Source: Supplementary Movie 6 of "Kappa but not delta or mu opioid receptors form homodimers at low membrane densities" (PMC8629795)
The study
The authors use live-cell fluorescence imaging to ask whether δ, κ and µ opioid receptors (ORs) are single or paired in the plasma membrane at different receptor densities.

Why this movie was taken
It is one of the PhotoGate recordings. A CHO cell with a high receptor density co-expresses one OR type in two versions: OR-GFP (green) and SNAP-tagged OR labelled with the dye DY-549P1 (red). The caption does not name the OR; the order of the movies suggests µOR, but this is unsure. Before filming, an area 10–15 µm wide was bleached with a focused laser, unbleached receptors were allowed to diffuse in for 5–20 s, and rings were bleached at its edge to limit their number. An iris then restricted the light to the central area. Single panel, total internal reflection illumination, green and red excited alternately and overlaid; overlapping green and red would look yellow. The clock runs from 30 to 1440 ms, about 30 ms per frame. Scale bar 2 µm.

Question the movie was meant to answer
How do the green and red receptor spots move, and do they overlap, and if so for how long?

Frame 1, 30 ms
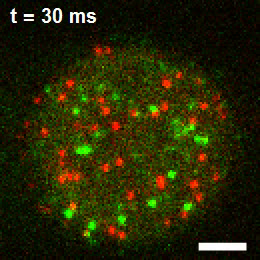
Opioid receptors are seven-helix receptors in the plasma membrane that bind opioids and, inside the cell, activate Gi/o proteins. Each drifts sideways in the fluid bilayer, so two copies will meet by chance. The question is whether they then stay together as a dimer, which could alter signalling, or part at once. Here a CHO cell makes one receptor type in two versions, GFP-fused and SNAP-tagged with DY-549P1. A lasting mixed pair should travel as one spot carrying both labels, whereas a chance encounter should separate within a few frames.

At this moment the gated membrane, about 8 µm across, holds several dozen well-separated receptor spots, with DY-549P1 spots outnumbering distinct GFP spots. The visible receptors have probably diffused in from unbleached membrane, while bleached ones remain as unseen neighbours. Most spots carry a single label. A few GFP and DY-549P1 receptors touch or partly overlap, but their centres are mostly offset by a few tenths of a micrometre, too far for a molecular dimer, though motion between the alternating exposures could add some offset. Some elongated, bright GFP spots probably contain two or more receptors close together. One frame cannot separate pairing from crowding; shared movement will be the test.

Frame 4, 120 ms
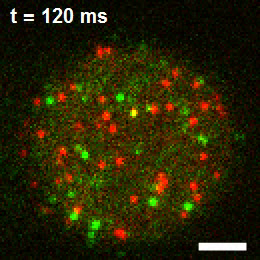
The receptors are wandering by diffusion in the bilayer, and this brings some GFP and DY-549P1 copies together. A DY-549P1 receptor typically shifts about 0.1 µm in 90 ms, some up to 0.2 µm. Near the middle of the upper half, a GFP receptor moves onto a nearly stationary DY-549P1 receptor, partly overlapping at 90 ms and coinciding at 120 ms. This could be the start of a dimer or just a crossing of paths; joint travel in later frames would decide. A neighbouring mixed pair touches at 60 ms, then lies side by side with centres 0.2–0.25 µm apart, as expected for a brief encounter. At the lower-left edge, a third pair shifts together by roughly 0.2 µm with centres still about 0.3 µm apart, perhaps by chance or shared confinement. A fainter GFP signal lands on the DY-549P1 member of that pair at 60 ms and is gone by 90 ms, the shortest contact so far.

The elongated GFP spot at left resolves into two receptors, confirming it was not one molecule, while two DY-549P1 receptors at the lower edge converge.

Several GFP spots vanish, probably through photobleaching or fast, blurred motion.

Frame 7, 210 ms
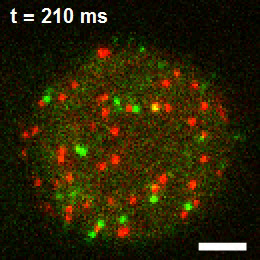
The receptors keep meeting and parting, and the first test goes against a lasting dimer. The GFP and DY-549P1 receptors that coincided at 120 ms still largely overlap at 150 ms, slide apart by 180 ms and lie about 0.3 µm apart at 210 ms. Their contact thus lasted roughly 60–90 ms, which fits either a chance crossing or a transient dimer.

The neighbouring mixed pair weakens my earlier reading of a single brief encounter. Its members move apart at 150 ms, close in again and coincide at 210 ms. Two receptors left near each other by diffusion will often meet again, though shared confinement could also hold them nearby.

Receptors of the same label do likewise: the two GFP receptors at left fuse into one spot by 180 ms and partly reopen by 210 ms. The lower-left mixed pair stops being visible as a pair when its GFP partner disappears, by bleaching or escape, so its lifetime stays unknown.

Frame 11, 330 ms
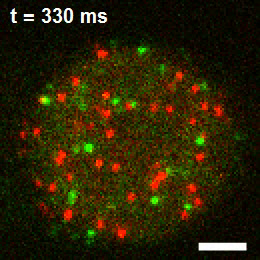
The receptors are still trading partners, and separation is clearest between two of the same label. The two GFP receptors at left stay merged or touching until 270 ms, then drift to about 0.5 µm apart by 330 ms, too far for a dimer. The first mixed pair, apart at 210 ms, meets again around 270 ms and reopens by 300 ms, showing that neighbours can re-collide before diffusion carries them off. Near the upper-left edge, another GFP and DY-549P1 receptor partly overlap for one frame, at 300 ms, before that GFP fades at 330 ms. Closer to the left edge, a separate mixed pair that has lain side by side, 0.2–0.3 µm apart, closes into overlap at 330 ms.

The second mixed pair is the exception. It coincides at 210, 270 and 300 ms, with GFP nearly absent at 240 ms, probably because GFP blinked. By 330 ms only the DY-549P1 receptor remains in almost the same place. No GFP receptor is seen moving away, so blinking or bleaching may have ended the overlap; about 90 ms is then a minimum contact time, and a transient dimer remains possible.

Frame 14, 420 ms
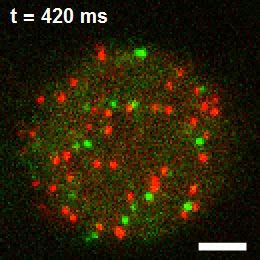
The receptors keep separating, and same-label pairs show it best. Two DY-549P1 receptors at lower left that share an elongated spot at 330 ms slide apart to about 0.5 µm by 420 ms. In the DY-549P1 chain below the middle, one receptor leaves while the rest stay close.

At the lower edge, the opposite happens. The two DY-549P1 receptors that converged at 120 ms still share one spot, which lengthens at 390 ms and shows two centres roughly 0.2 µm apart at 420 ms. The spot is nearly twice as bright as a typical DY-549P1 receptor, so the two have probably kept close for about 300 ms, through binding, shared confinement or repeated collision.

Mixed contacts give no durable pair. The left-edge pair that closed at 330 ms still partly overlaps at 360 ms; its GFP is gone by 390 ms while DY-549P1 remains, probably through bleaching or blinking, leaving the lifetime unknown. At lower right, a GFP receptor stays between two DY-549P1 receptors throughout, but their centres remain roughly 0.3–0.4 µm apart. The GFP and the lower DY-549P1 receptor hardly move, as if held in place, so they can stay neighbours without binding.

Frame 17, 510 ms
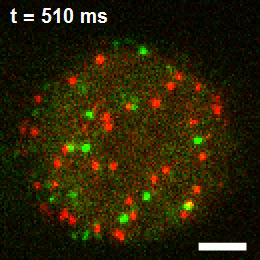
Random motion now brings one GFP receptor and one DY-549P1 receptor into real overlap. In the lower-right trio, a DY-549P1 receptor closes in from about 0.3 µm at 420 ms to less than 0.2 µm at 450 ms and largely overlaps the GFP receptor at 480 and 510 ms, with centres about 0.15 µm apart. Their contact is thus about 60 ms old and still running, so the separation I stressed there did not last. The DY-549P1 receptor does the moving; the GFP receptor stays where it was.

The mixed pair near the middle of the upper half separates to nearly 0.5 µm at 450 ms, then closes to about 0.2 µm by 510 ms, which favours repeated encounters over a stable bond. At left, the two GFP receptors continue apart to roughly 0.65 µm, while one is met by a slowly approaching DY-549P1 receptor. Two DY-549P1 receptors above the middle also converge and touch.

Several DY-549P1 receptors disappear, including one from the chain below the middle, with no clear onward track. Bleaching probably explains many losses, so a vanished label is not proof of dissociation.

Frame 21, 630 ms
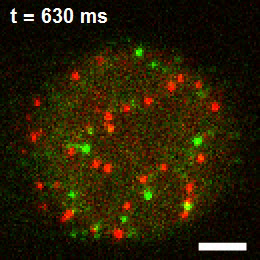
One mixed pair now stays close for longer than any before it, although not as a fixed unit. In the lower-right trio, the GFP and DY-549P1 receptors have remained within about 0.2 µm since 450 ms, some 180 ms. The GFP receptor moves less than 0.05 µm in that time, while the DY-549P1 receptor shifts about 0.3 µm around it and the gap varies between about 0.15 and 0.2 µm. A tight dimer should keep its members together, so a mobile receptor lingering beside a held one fits better, though a transient dimer is not excluded. The third receptor, a DY-549P1 one about 0.4 µm away, is as still as the GFP receptor, which makes local immobilisation plausible.

Elsewhere proximity does not become joint travel. The upper-middle pair never coincides and ends nearly 0.4 µm apart with its GFP dimming. At left, the DY-549P1 receptor partly overlaps its GFP neighbour at 600 ms, then shifts below it. Two lower-left DY-549P1 receptors, probably those that separated by 420 ms, merge again into one elongated spot. Further labels fade, mostly through bleaching, I suspect.

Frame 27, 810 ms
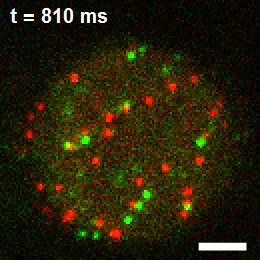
Most receptors keep separating after contact, but the lower-right mixed pair persists. Its DY-549P1 receptor has stayed within about 0.2 µm of the GFP receptor since 450 ms, some 360 ms, long for a single chance crossing. Yet it keeps moving along one side of the GFP receptor, closest at 690 ms (0.1 µm) and about 0.2 µm off again by 720–750 ms, while the GFP receptor stays put. The two are therefore not travelling as one, and repeated collision with an immobilised receptor seems more likely than a lasting bond. DY-549P1 neighbours still lie on either side.

The upper-middle pair, nearly 0.4 µm apart at 630 ms, meets again and lies within 0.1–0.15 µm from 690 to 750 ms. Its GFP is missing at 780 ms, probably by blinking, and partly overlaps DY-549P1 at 810 ms, so this may be one contact rather than two. At left, a GFP signal sits on one side of the DY-549P1 receptor, overlaps it, then appears on the other side, so successive GFP receptors may be visiting.

Two GFP spots, at the top edge and below the middle, elongate and open into receptors about 0.5 µm apart. One DY-549P1 receptor near the centre-left vanishes within one frame, consistent with single-molecule bleaching.

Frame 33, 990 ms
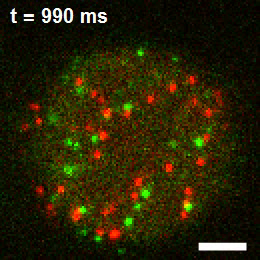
The upper-middle pair completes its longest close contact and then breaks it. From a partial overlap at 810 ms, the GFP and DY-549P1 receptors coincide within about 0.1 µm through 840–930 ms, loosen at 960 ms and lie about 0.3 µm apart at 990 ms. Both labels survive, so this is separation rather than bleaching. They have been within 0.2 µm since 690 ms apart from the one frame without GFP, so the contact may have lasted about 270 ms. That makes my re-collision reading less secure: a transient dimer is plausible, but the pair shifted together by only about 0.15 µm, too little to show joint travel.

The left mixed pair overlaps at 840–900 ms and drifts the same way by about 0.1 µm; by 930 ms its DY-549P1 is gone and only faint, spread GFP remains. Bleaching, fast movement or joint departure could explain this, so its lifetime is unknown.

The lower-right contact is looser than it looked. At 840–930 ms the DY-549P1 receptor sits about 0.25 µm from the GFP receptor, having crossed to its other side, and closes to less than 0.2 µm again only at 990 ms. Elsewhere, GFP receptors appear beside DY-549P1 receptors at upper left and lower left without coinciding, while a touching pair below the middle separates to about 0.4 µm.

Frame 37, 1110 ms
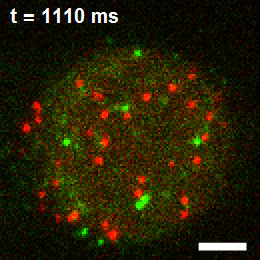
The longest-lived mixed neighbours now part. In the lower-right group, the DY-549P1 receptor is still within 0.2 µm of the GFP receptor at 1020 ms, then lies about 0.3 µm away at 1050 and 1080 ms. The two have hovered at 0.1–0.3 µm since 450 ms, but with gaps and no shared path. By 1110 ms the GFP is nearly gone and two of the three DY-549P1 receptors remain. The GFP probably bleached or blinked after the offset opened. The original partner may instead have bleached as its neighbour moved in, so the parting is likely but not certain. The GFP and lower DY-549P1 receptors have hardly moved, so something probably holds them in place.

The upper-middle pair stays 0.3–0.5 µm apart, strengthening the case that its contact was transient. At right, a GFP and a DY-549P1 receptor remain neighbours at 0.35–0.4 µm without coinciding, so proximity alone does not lead to lasting capture.

Same-label meetings continue: two GFP receptors below the middle converge from about 0.6 µm into one elongated spot, while a third nearby goes dark at 1110 ms, by blinking or bleaching.

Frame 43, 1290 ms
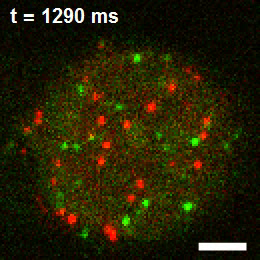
The clearest unbinding so far is in the upper-middle pair: its GFP and DY-549P1 receptors, 0.3–0.4 µm apart at 1110 ms, drift to about 0.8 µm apart with both labels still visible. They have now escaped each other's neighbourhood, so their earlier contact, even if a dimer, was reversible.

In the lower-right group, the GFP returns at 1140 ms almost where it faded, so it blinked rather than bleached; a GFP receptor below the middle that went dark in the same frame also returns. The upper DY-549P1 neighbour is last seen faintly at 1140 ms, about 0.6 µm off, so it probably left before it vanished; the lower one is gone by 1170 ms, probably bleached. The GFP receptor stays nearly still to 1290 ms without either, so they were not what held it. A cytoskeletal tether, a coated pit or a dark partner could; about a fifth of µ-opioid receptors were virtually immobile in other CHO cells (PMC7125027).

New mixed contacts are short. At upper left, a GFP signal and a DY-549P1 receptor overlap at 1140–1170 ms and lie nearly 0.5 µm apart by 1290 ms; near centre-left, a faint GFP coincides with DY-549P1 at 1230 ms, shifts aside and overlaps again at 1290 ms. The right-hand neighbours still do not coincide.

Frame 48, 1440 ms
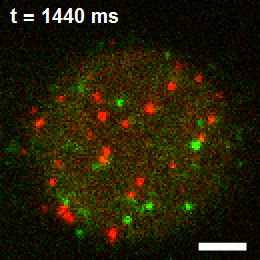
The receptors end the movie as they began, meeting without settling into mixed pairs. Below the middle, two DY-549P1 receptors approach from about 0.7 to 0.45 µm by 1380 ms, then return to 0.7 µm by 1440 ms. Near centre-left, two others close from 0.7 to about 0.4 µm by 1380 ms and stay at that distance, and faint GFP appears beside them in the last frame; the outcome is not recorded.

The centre-left mixed overlap at 1290 ms ends by 1320 ms with only DY-549P1 visible, so GFP loss may hide its true duration. The upper-middle pair stays apart, at about 0.9 µm, and the right-hand neighbours wander between 0.4 and 0.55 µm. The lower-right GFP receptor stays almost still with no labelled partner returning, which again favours something holding it.

Across 1.4 s, close mixed contacts lasted from about one frame to perhaps 270 ms, with one looser association of over half a second, and none clearly travelled as a unit. This favours mainly single receptors with reversible encounters, although bleaching, blinking and unseen partners could hide dimers.

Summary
Opioid receptors drift through the plasma membrane, so copies meet by chance, and dimers would show as lasting shared motion. Most visible receptors begin well separated (30 ms) and typically shift about 0.1 µm in 90 ms. An early mixed contact, closest at 120 ms, opens by 210 ms. The two GFP receptors at left merge, then stand about 0.5 µm apart by 330 ms.

The upper-middle GFP and DY-549P1 receptors meet repeatedly, stay within 0.2 µm from 690 to 960 ms (GFP missing at 780 ms), separate by 990 ms and are about 0.8 µm apart by 1290 ms. At lower right, a mobile DY-549P1 receptor hovers 0.1–0.3 µm from an almost immobile GFP receptor from 450 to 1080 ms, changing sides. That GFP blinks at 1110 ms and ends without a visible partner. Fading labels, probably bleached, truncate many tracks.

The system looks like mainly single receptors that collide and part, with a few held locally, perhaps by cortical actin or coated pits. These structures are unseen, and so is any signalling.

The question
The movie answers this partly. GFP and DY-549P1 receptors mostly wander independently. About 7% of GFP spots lie within 0.2 µm of a DY-549P1 spot, no more than when the two labels are compared at mismatched times (5–8%). Within 0.1 µm there is a small excess (about 2% against 0.5–1.7%), to which the upper-middle pair contributes much. Close overlaps last from about one frame to perhaps 270 ms; the lower-right association lasts longer but is loose. None clearly travels as a unit. The best evidence for reversibility is the upper-middle pair, which separates with both labels visible (990–1290 ms).

Most contacts fit chance crossings, but a transient dimer would look similar. Dopamine D2 receptors, imaged at 37 °C, stayed within 0.22 µm for 87 ms on average, against 19 ms for a monomeric control (PMC5913388), while µ-opioid dimers were put at about 1.8 s (PMC7125027). Bleaching, blinking, alternating exposures, same-label pairs and dark partners prevent a dimer fraction or lifetime from one cell.

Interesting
The lower-right GFP receptor stays within roughly 0.1 µm throughout, and a DY-549P1 receptor about 0.4 µm away is equally still until it vanishes, while another moves freely around the GFP. Each may sit in a clathrin-coated pit or be tethered or bound to a dark partner. I am confident they are held, but not why. Co-imaging clathrin, and tracking after latrunculin, would test this.

At right, a GFP and a DY-549P1 receptor stay about 0.3–0.55 µm apart from 990 to 1440 ms. Both drift slightly the same way, but their individual steps are not correlated, so shared confinement is only a guess. In the study's membrane-anchor control (PDGFRTM), filmed the same way but more crowded, overlaps also match mismatched times. A density-matched control and simulated diffusion would show how long unbound neighbours stay close.

Two DY-549P1 receptors at the lower edge merge at 120 ms and then share a spot that drifts about 0.4 µm by the end, showing two centres at about 420–480 ms. It stays nearly twice as bright as a typical DY-549P1 spot, although another receptor comes close late on. This is the best candidate for joint travel here, though crowding could mimic it; confidence is low. Counting bleaching steps at higher resolution would distinguish these.

